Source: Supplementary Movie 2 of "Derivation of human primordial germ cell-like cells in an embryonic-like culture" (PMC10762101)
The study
The authors grow primed human pluripotent stem cells in a culture (Gel-3D) meant to mimic the epiblast around implantation. They vary the cell seeding density, the gel bed, and the concentration and timing of a dilute matrix (Geltrex) overlay, and ask which structures and cell types form, including primordial germ cell-like cells (PGCLCs).

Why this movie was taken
It follows one colony under a condition cited in the text as 30,000 cells per square cm, no gel bed, and 4% Geltrex overlay added 2 or 12 h after seeding; which time applies here, and the exact cell line, are not stated. One panel, transmitted-light time-lapse. The printed clock is culture time (t), 15 h in the first usable frame; the frame interval is not stated. After live imaging the cells were stained with DAPI (nuclei) and for the germ cell markers TFAP2C, NANOG and SOX17, and the stain is overlaid at the end. The colour key is not given beyond a printed green-cyan label, "PGCLCs"; blue is probably DAPI. Scale bar 50 µm.

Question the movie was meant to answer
How does the shape of a colony change over time in this culture, and which cells, if any, carry the germ cell markers at the end, and where?

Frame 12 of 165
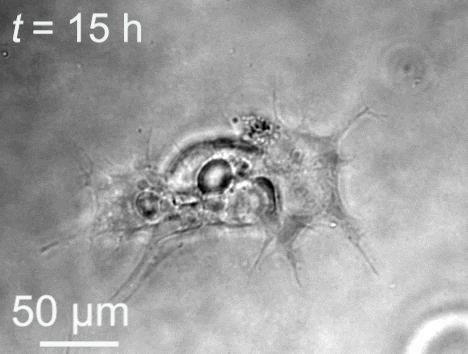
Primed human pluripotent stem cells stand in here for the epiblast around implantation. In other work, such cells, once covered by dilute basement membrane extract, deposit laminin above them and open lumens, and with BMP signalling some become amnion-like or germ cell-like (PMC10326346). TFAP2C and SOX17 together with NANOG mark PGCLCs, because SOX17 separates them from pluripotent cells and NANOG from endoderm. The film's title card calls this structure an irregular cyst. With no gel bed beneath, the cells must adhere to the dish while dilute matrix reaches them from above, and the experiment asks what shape results and where germ cell-like cells arise.

At 15 h the colony is still a loose, irregular group, not a closed epithelium. Flattened cells at both ends have spread on the substrate and extend thin, branched processes tens of micrometres long, probably exploring and pulling on it; a ROCK inhibitor used at seeding could exaggerate this shape, but none is stated. Between them sits a smooth, refractile sphere about 20 µm across. A fluid-filled vacuole or a very small lumen would look like this, and so would a rounded cell. The dark granular cluster at the colony's edge is probably a dead cell. The arched border nearby could be a thick cell margin. Transmitted light cannot reveal fate yet.

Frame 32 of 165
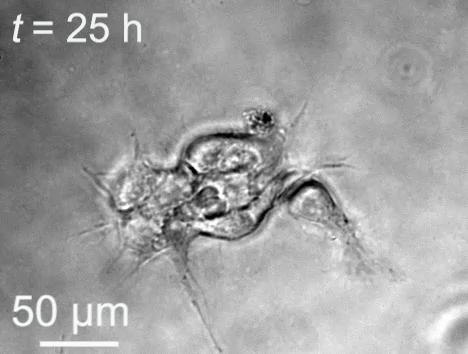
The colony is proliferating while it gathers its flat cells into a thicker cluster. At 17 h the broad sheet cell at one end, flat half an hour earlier, is a sphere about 40 µm wide; by 18 h two smaller rounded bodies occupy its place, one pressed against the upper part of the colony and one outside it. Mitotic rounding followed by division is the best reading. The inner daughter flattens over the colony's shoulder, and the outer one re-spreads behind a tapering process by 20 h and becomes a separate outlier. The fringe at the opposite end does the same: it rounds to about 40 µm at 19 h, is cleft by 20 h, and by 21 h is two cells meeting along a sharp border. A cell on the lower margin rounds at 21 to 22 h, but I cannot follow its daughters.

By 25 h the colony's main body has shortened from roughly 160 to 110 µm, probably as actomyosin tension and cadherin contacts outweigh adhesion to the dish, while new thin processes still probe the surroundings. The smooth sphere in the core persists for about 4 h and then dims, too long for a mitotic cell, so a vacuole or small lumen fits better. No larger lumen has formed.

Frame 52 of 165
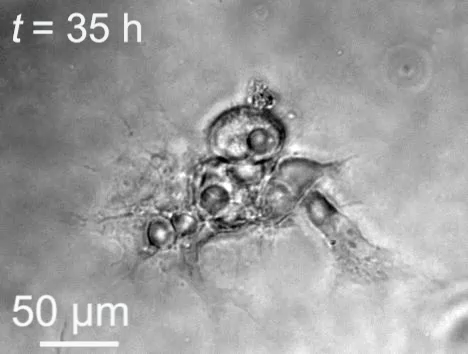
The colony is pulling its cells into a smaller core while its outer part thins. The cells opposite the tapered outlier lose their thick bodies by about 30 h, leaving a faint lacy fringe that is either very thin spreading cells or retraction fibres and cell remnants. The long process fades by 33 h, while the tapered cell stays anchored beside the core.

Smooth spheres 15 to 20 µm wide now lie in several cells. In the upper cell some swell from 26 to 30 h and then shrink or blur from 33 h, with small ones still present at 34 h, which suggests fluid-filled vacuoles; the core sphere stays distinct from 30 to 35 h, too long for ordinary mitotic rounding. Engulfed or dying cells remain possible.

Between 34 and 35 h the upper cell abruptly rounds up, from about 75 µm long to a dome about 50 µm wide. A change this fast, resembling the earlier cells that rounded and then split, fits entry into mitosis. The rounded outline contains a single smooth sphere, which favours a vacuole carried inside that cell, although a body lying above or below it could look the same. I would not call this a lumen.

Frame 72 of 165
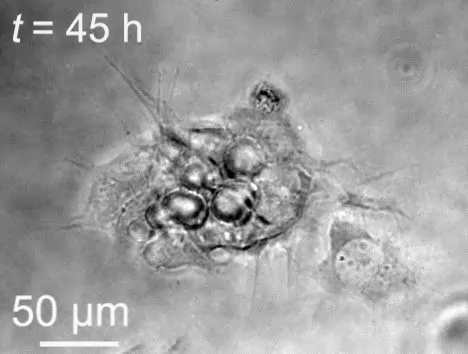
The upper cell completes a division rather than a passing contraction: within half an hour of rounding, a cleft splits the dome into two lobes at 35 h, and by 36 h two cells lie side by side, one flattening under the debris. The smooth sphere goes with that flattening cell and a second swells in its sister. Spheres that stay with individual daughters look more like intracellular vacuoles than a shared lumen. A granular core body about 40 µm wide is round for a single view at 37 h, again like mitosis, though I cannot identify its daughters. The dark cell at the colony's shoulder rounds up at 38 h, then by 40 h stretches along the lower margin, probably as contacts and cortical tension draw it into a shared contractile edge.

The opposite fringe thickens into a spread sheet with rounded, nucleus-like bodies by 40 h, so it was at least partly living cells. The tapered outlier is alive too: it has flattened, exposing a large nucleus with nucleoli.

The refractile bodies in the core enlarge to 25 to 30 µm and several persist from 40 to 45 h. Fluid-filled vacuoles or cavities fit this growth, but rounded cells on top remain possible. No epithelium-lined lumen is clear.

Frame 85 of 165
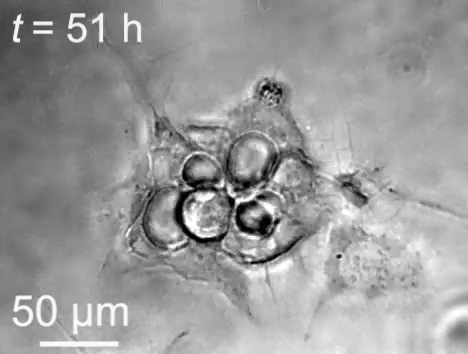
The colony is probably building several fluid-filled compartments that swell and merge rather than opening one central lumen. Two abutting smooth spheres at the end opposite the flat outlier persist until 47 h, and by 48 h a single sphere about 30 µm wide occupies their place, which looks like coalescence. The upper sphere grows from about 25 µm to an oval of roughly 30 by 37 µm. Smooth contents, growth and apparent fusion weaken the idea that these are rounded cells on top, though transmitted light cannot distinguish intracellular vacuoles from small lumens between cells.

Proliferation continues around them. The spread sheet beside the merging spheres domes up to about 35 to 40 µm at 45 h, and by 46 h smaller domes occupy its place before flattening, so it probably divided. At 51 h a granular, sharply bounded sphere about 35 µm wide stands between the compartments and presses into the merged one. It differs from the smooth compartments in texture and is most likely a cell rounded for mitosis, though a dying cell is possible.

The other outer cells keep remodelling: the lower margin sends out a pointed protrusion, and the outlier spreads until its nuclear outline fades.

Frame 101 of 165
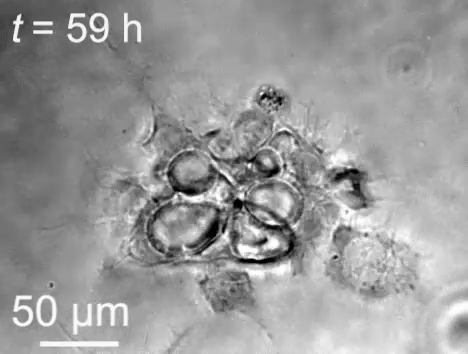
The colony keeps inflating its fluid-filled compartments, and one collapses as the cell covering it appears to divide. The upper cavity grows into a teardrop about 36 by 43 µm, capped by a flattened cell. Between two views half an hour apart at 57 h it vanishes while the cap becomes a granular, rounded body about 40 µm wide, and by 58 h two smaller bodies lie there. Mitotic rounding probably squeezed or opened the cavity, although rupture first, with recoil of the cell, cannot be excluded. In zebrafish vessels, a lumen enclosed by one cell also collapses at mitotic rounding and refills after division (PMC4610218); here a much smaller sphere occupies the site by 59 h.

The cavity near the lower margin lengthens to about 47 µm, and the one beside it also grows. Opposite them a smooth compartment and a granular cell that thickens along the margin meet at a dark central node, perhaps a shared contractile junction, though still not an identifiable single lumen.

The earlier granular sphere is gone by 52 h, brief enough for mitosis, but I cannot identify daughters. Outer cells retract: the long process beside the colony fades while its cell thickens, the flat outlier compacts, and a lower-margin cell draws in its protrusion and sits compactly just outside.

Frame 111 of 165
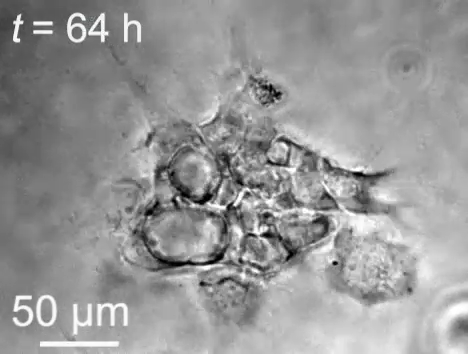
The colony now behaves differently at its two ends: cavities opposite the flat outlier keep inflating, while those nearer it are lost as cells round up beside them. The larger surviving cavity widens from about 47 to 54 µm and the one above it also grows, consistent with continued fluid uptake.

On the lower margin near the outlier, the granular cell rounds at 60 h to about 35 µm, with a dark bar about 10 µm long across its middle that could be a chromosome plate. The bar is gone half an hour later, and a coarse, rounded body remains until about 62 h and then flattens. Division is likely, but I cannot follow two daughters.

The dark cell draws in and rounds against the colony at 63 h. In the next view two bodies lie there; by 64 h one has stretched outward again and another lies within the colony, so this was probably also a division. The neighbouring smooth compartment is indented as the cell rounds and divides, and is gone at 64 h, replaced by granular, angular cells. Squeezing or drainage as its wall is rearranged would fit.

The dark cell's link to the colony is a straight, taut edge, probably under actomyosin tension. The central node vanished by 60 h, so it was not a lasting contractile junction.

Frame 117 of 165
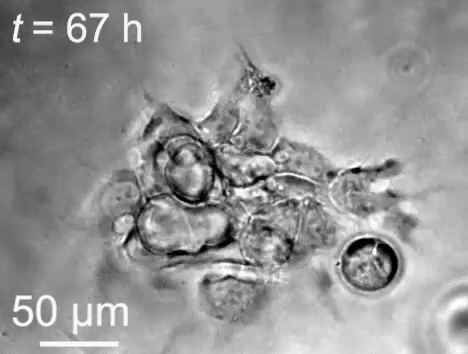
The flat outlier abruptly gives up its substrate adhesion: after staying spread through 66 h, it is a refractile sphere about 37 µm wide at 67 h. The speed and the cell's earlier healthy spreading fit mitotic rounding, and a band crosses its middle at first, but I cannot identify chromosomes. Detachment before death remains possible.

The granular cell capping the upper compartment also rounds, to nearly 40 µm at 67 h, and is flat again in the next view. This resembles the other brief mitotic roundings in the colony, but no two daughters separate clearly, so a contractile pulse is possible. The compartment survives but immediately shows nested rims, perhaps because its wall was squeezed and folded inward, or because vesicles overlap.

The colony's largest compartment, now about 58 µm long, develops a waist, and a thin line spans it at 67 h. A septum, a fold or a cell border lying across the cavity could explain this; so could cleavage, though the compartment's long persistence argues against one dividing cell.

In the core, small spheres appear around 65 h and shrink, while an elongated smooth body forms by 66 h and turns lumpy, so compartments still form near the centre but are unstable. The dark cell's taut edge has given way to several blunt processes.

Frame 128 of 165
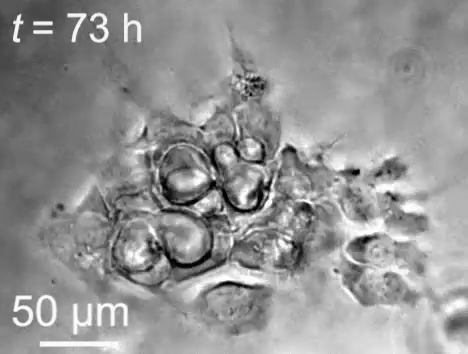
The flat outlier was dividing, which settles the earlier alternative of detachment before death: the rounded cell at 67 h is two abutting daughters by 68 h. By 73 h both have flattened and show nucleus-like outlines, lying side by side outside the colony. Proliferation therefore continues at its edge.

Inside, the compartments reorganise rather than merge steadily. In the upper compartment, the inner rim expands from about 22 to 36 µm between 68 and 70 h, nearly filling the outer one, then plateaus. A swelling vacuole or small lumen fits, though focus may exaggerate the growth. By 73 h a curved border crosses it.

The largest compartment is being split. A granular, curved body appears inside its outer half by 68 h, the waist deepens, and by 72 h the outline has bent into two abutting bodies, one smooth and one granular. Because the outline was single and smooth until 66 h, a cell has probably bulged into or over it, or a new border has partitioned it; two neighbours overlapping all along is less likely.

The lumpy core body persists, joined by smaller smooth spheres. Opposite the daughters, the fringe spreads into a broad sheet by 73 h as its small blebs or vesicles disappear. No shared central lumen is evident.

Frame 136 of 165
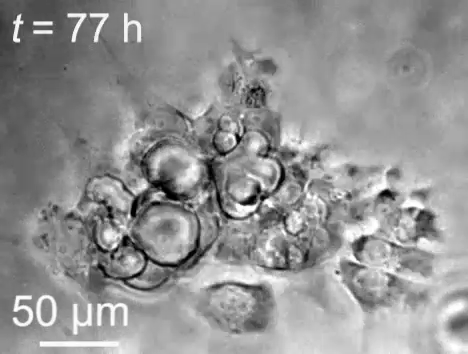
The colony's smooth compartments are still inflating, and the two bodies into which the largest compartment split now behave oppositely. The smooth one draws into a teardrop at 74 h, becomes oval by 75 h and is round by 77 h, widening from about 35 to 43 µm. Swelling followed by rounding suggests rising internal pressure, probably from fluid uptake, though flattening cannot be excluded. The granular one is squeezed into a narrow column by 75 h and then breaks into smaller rounded lobes, perhaps a compressed or blebbing cell. Above it, part of the fringe thickens into a lobed cell.

The core body expands to about 44 by 56 µm and holds a distinct inner sphere from 75 h. A lobe separates from it by 74 h, while another small sphere appears continuous with it by 76 h, suggesting budding and fusion, though overlap could mimic both. The upper compartment keeps its size but loses its crossing border, so that was probably no lasting septum. The daughters stay spread outside. A single epithelial lumen is still not evident.

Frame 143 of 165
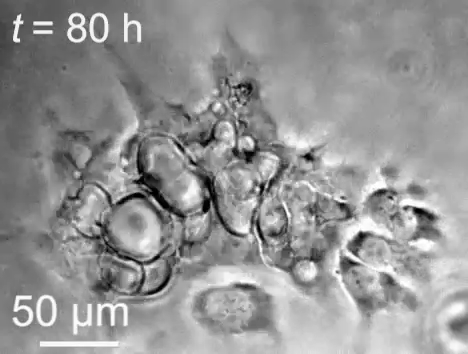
The smooth compartments now mostly change shape rather than inflate, suggesting that the cells around them are squeezing and rearranging them. The upper one lengthens from about 43 by 38 µm to 58 by 29 µm and develops a shallow waist by 80 h. A faint band crosses it, but compression, two overlapping compartments or early constriction could all explain this. The lower one turns lozenge-shaped, then rounds again at about 41 µm while shifting outward, so its swelling has paused without drainage.

The core body loses its distinct inner sphere by about 79 h and narrows to a granular wedge as a side lobe pinches in. This again suggests unstable vacuoles or rearranging cells rather than a maturing lumen.

In the fringe, a sphere stands out at 79 h, and a flattened cell occupies its place by 80 h, probably a cell or large bleb re-spreading. Cells between the core and the daughters also flatten into a continuous-edged sheet, while a long process now reaches outward beyond the upper compartment. The daughters remain spread.

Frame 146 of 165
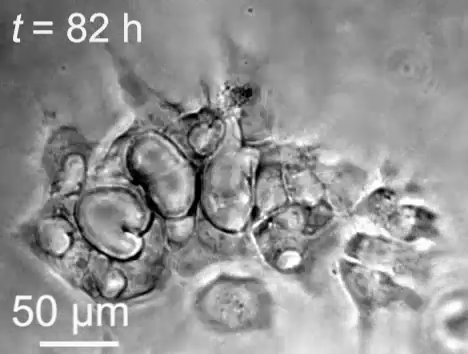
The colony's cells are pulling their borders into tauter lines while the smooth compartments deform without draining. The lower compartment turns polygonal near 81 h and is then indented from its inner side. By 82 h a deep cleft sets off a lobe, although the whole has widened to about 48 µm. A neighbouring cell pressing in, or local actomyosin contraction, fits a dent without volume loss. A one-sided cleavage furrow or two overlapping bodies remain possible, and an indented body was lost within an hour at 63 to 64 h.

The upper compartment stays whole and its waist does not deepen, which weakens early constriction. The core body, last a narrowing wedge, stretches into a smoother oval with a tapered process as its side lobe bulges, then flattens against it; a small body above becomes distinct.

The fringe spreads into a straight-edged sheet. Between core and daughters, thin borders outline polygonal cells converging on a node, suggesting epithelial-like contacts, though junctions are not labelled.

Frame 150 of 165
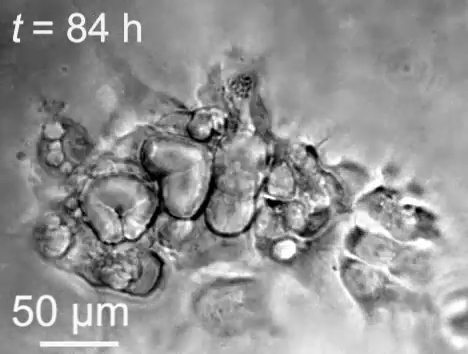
The two smooth compartments now fold without draining, so their walls are probably buckling as neighbours press in or actomyosin tightens locally. Some fluid loss, leaving slack wall, could contribute. In the lower one, the cleft deepens and its mouth shifts toward the outer margin. By 84 h, folds converge on a dark central point, while the outline stays about 49 µm wide. Several wedge-shaped cells meeting at a point could look similar, but I cannot show cell borders or a lumen there.

The upper compartment bends around a deepening notch on the side facing its neighbour and becomes heart-shaped, so dismissing its waist was premature. The one-sided notch favours folding over symmetric division, although asymmetric cleavage remains possible.

The core body lengthens, then turns granular and lobed. Beside it, the thin polygonal sheet gathers into thicker, lumpy cells, so that epithelial-like arrangement was transient. In the fringe, the elongated body breaks into small spheres by 83 h, seen within a compact cell by 84 h, perhaps vacuole fragmentation. The daughters remain spread outside.

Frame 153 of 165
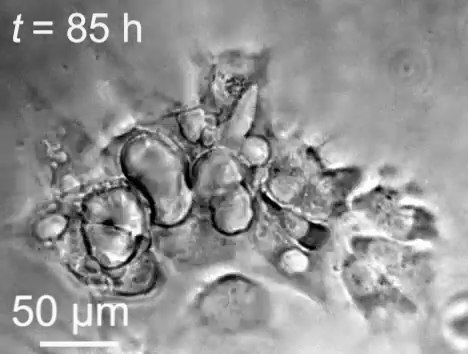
The folds in the smooth compartments open again as quickly as they formed, so they were probably reversible buckling under shifting actomyosin tension rather than steps in a division. The upper compartment loses its heart shape within the hour and stretches to about 65 by 33 µm, gently waisted but undivided; this weakens asymmetric cleavage.

In the lower compartment, the converging folds give way to lobes near its outer margin, then return by 85 h as lines radiating from a dark point with one border crossing the whole body. A rosette of wedge-shaped cells around a tiny lumen now seems more plausible, though folded membrane could look the same.

The core body pinches into two abutting bodies, each about 30 µm wide. Cytokinesis fits, but so does separation of neighbouring cells or vacuoles. Beside them, a spindle-shaped body and an 18 µm sphere emerge.

In the fringe, the vesicle-filled cell dwindles to small remnants, from flattening or death, while the lumpy cells near the daughters flatten again.

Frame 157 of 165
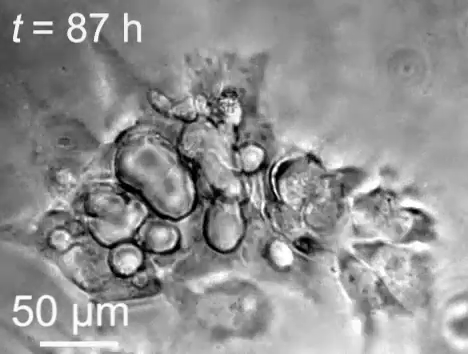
The lower compartment now breaks apart instead of refolding, so calling all its folds reversible was premature. By 86 h a border spans it fully, and by 87 h a main body about 40 µm wide lies beside two separate smooth spheres of 20 to 25 µm. The pieces together keep roughly the original bulk, which argues against drainage. Vacuole fission, or a tight cluster of cells coming apart, would fit; their smooth, separate outlines weaken the idea of a rosette around a stable lumen. As it fragments, the neighbouring upper compartment loses its waist and plumps to about 66 by 38 µm, perhaps because pressure from outside eases.

In the core, the two abutting bodies do not separate as daughters: the upper one broadens into a lumpy column continuous with the spindle-shaped body, leaving the lower as a necked sac. Cytokinesis is therefore less likely.

A flat, nucleus-like outline appears in the fringe where the remnants lay, favouring flattening over death. Cells near the daughters dome up again.

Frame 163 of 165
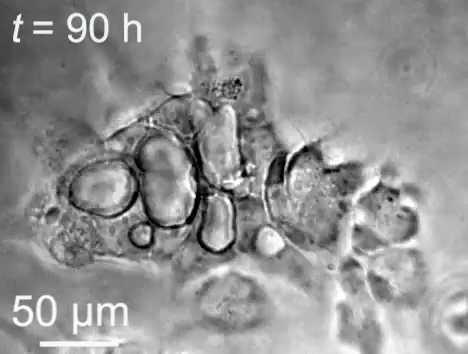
The lower compartment rounds up again instead of falling apart, so fragmentation was only partial: it shed small pieces and kept a stable main body. Its folds vanish by 88 h, leaving a smooth oval about 44 by 38 µm at 90 h. The two detached spheres come together, shrink, and by the later 89 h view are replaced by one sphere of about 20 µm, which then shrinks to 16 µm. Apparent fusion followed by loss of volume fits fluid-filled vesicles better than cells, although overlap or one sphere collapsing could look similar. Fluid might be returning to neighbouring compartments, but I cannot trace it.

The upper compartment keeps roughly the same projected size while turning upright and regaining a notch. The core column smooths into an elongated body above the narrowing sac.

The lobes above flatten into a sheet with a taut edge arching over the compartments, probably under actomyosin tension, while the opposite fringe retracts into a granular, vesicle-rich margin. The outlier's two daughters remain outside, one drawing into a long narrow strip beside its broader sister, with the cell that earlier stretched out of the colony lying next to them. No single epithelial lumen is evident.

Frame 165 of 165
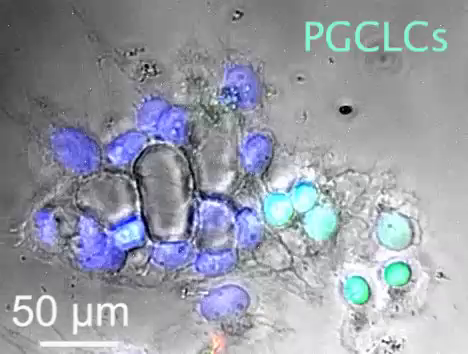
The irregular cyst has separated into two cell populations by fate, with germ cell-like cells at one end and unlabelled cells around the fluid-filled compartments. Six nuclei carry the PGCLC label: three clustered in the domed cells at the colony's edge and three in separate cells beyond. Two of these outer nuclei lie where the outlier's daughters sat at 90 h, so both daughters are very probably labelled; the third lies in the neighbour that had stretched out from the colony. The labelled nuclei are rounder and mostly smaller (about 16 to 22 µm) than the roughly 14 others, which are often large and flattened and press against the compartments. In other work on overlay cultures, PGCLCs arise alongside amnion-like and mesoderm-like cells (PMC10326346), so the unlabelled cells could be amnion-like; no marker here tests that. The balance of signals differs between labelled nuclei, and the overlay does not separate TFAP2C, NANOG and SOX17 for each cell.

The two largest smooth compartments hold no nuclei of their own, while neighbouring nuclei press against their rims. This argues strongly against rounded cells and supports fluid-filled cavities, though vacuoles and small lumens remain possible; signal over the core sac may be an overlapping nucleus. One bright, compact nucleus beside them, close to where the last small sphere shrank, could be condensed or partly marker-positive. When the PGCLC fate arose is unknown.

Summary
The colony develops through matrix adhesion, cell contraction, repeated division and fluid-filled compartments, into what the title card calls an irregular cyst. At 15 h its stem cells form a loose group with long processes; by 33 h they have drawn into a smaller core, probably as actomyosin tension and cell contacts outcompete adhesion. Cells repeatedly round to about 35 to 45 µm for an hour or less; the clearest divisions come at 17 to 18 h, 19 to 21 h, 35 h, 57 to 58 h and 67 to 68 h. The first produces an outlier that lives apart from the colony and divides at 68 h. From about 40 h smooth compartments swell, and some merge in appearance by 48 h. One collapses at 57 h just as the cell capping it rounds to divide, and another is lost at 63 to 64 h beside a rounding, probably dividing, cell. From 78 to 90 h the survivors fold, reopen and partly fragment, and no single central lumen becomes evident. The final stain shows germ cell-like cells at and beyond one edge, and unlabelled cells around the compartments. In other overlay cultures, BMP signalling drives such fate separation (PMC10326346); this movie does not measure it.

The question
The movie answers the question partly. It clearly shows this colony changing from a loose, spread group (frame 12) to a compact core with several smooth compartments (frame 85), then a lobed, multi-compartment structure with flat cells around it (frames 128 and 150). The paper's other movie gives the contrast: a columnar cyst there opens one central lumen by about 48 h, and a squamous cyst passes through small compartments but has one large lumen by about 66 to 68 h. Frame 165 places the PGCLC label in six nuclei: three clustered at the colony's edge opposite the fringe, and three in separate cells beyond, two of them at the outlier daughters' last positions. About 14 others, mostly around the compartments, lack it; one compact nucleus is ambiguous. The overlay does not show each marker separately, so co-expression per cell rests on the authors' label. When the fate arose remains unanswered. The legend reports five similar repeats, but not how often labelled cells take these positions.

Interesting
First, compartments fail when neighbouring cells round up. The 57 h collapse is seen between two views half an hour apart, so I am confident of the coincidence but not of the order. In zebrafish vessels a lumen held by one cell collapses at mitotic rounding and refills (PMC4610218). A thinly covered cavity bordered by few cells may be unusually exposed to this, which could help explain why compartments do not settle into one lumen. Live membrane and chromatin reporters with extracellular dextran, plus podocalyxin and ZO-1 staining, would show whether these are vacuoles or lumens and which breaks first.

Second, two outer labelled nuclei probably belong to daughters of a cell that left the colony at 18 h and divided at 68 h. Both sisters carrying the label would fit a fate set before that division, or a shared environment after it. Position alone is not sufficient, because another cell outside the colony is unlabelled. A live TFAP2C or SOX17 reporter with nuclear tracking would separate these.

Third, unlabelled nuclei are mostly larger and flatter than labelled ones. I am fairly sure of the difference, but not its cause: amnion-like identity, or stretching by compartments. Staining for ISL1 and GATA3, plus nuclear volume and contractility inhibition, could separate these.

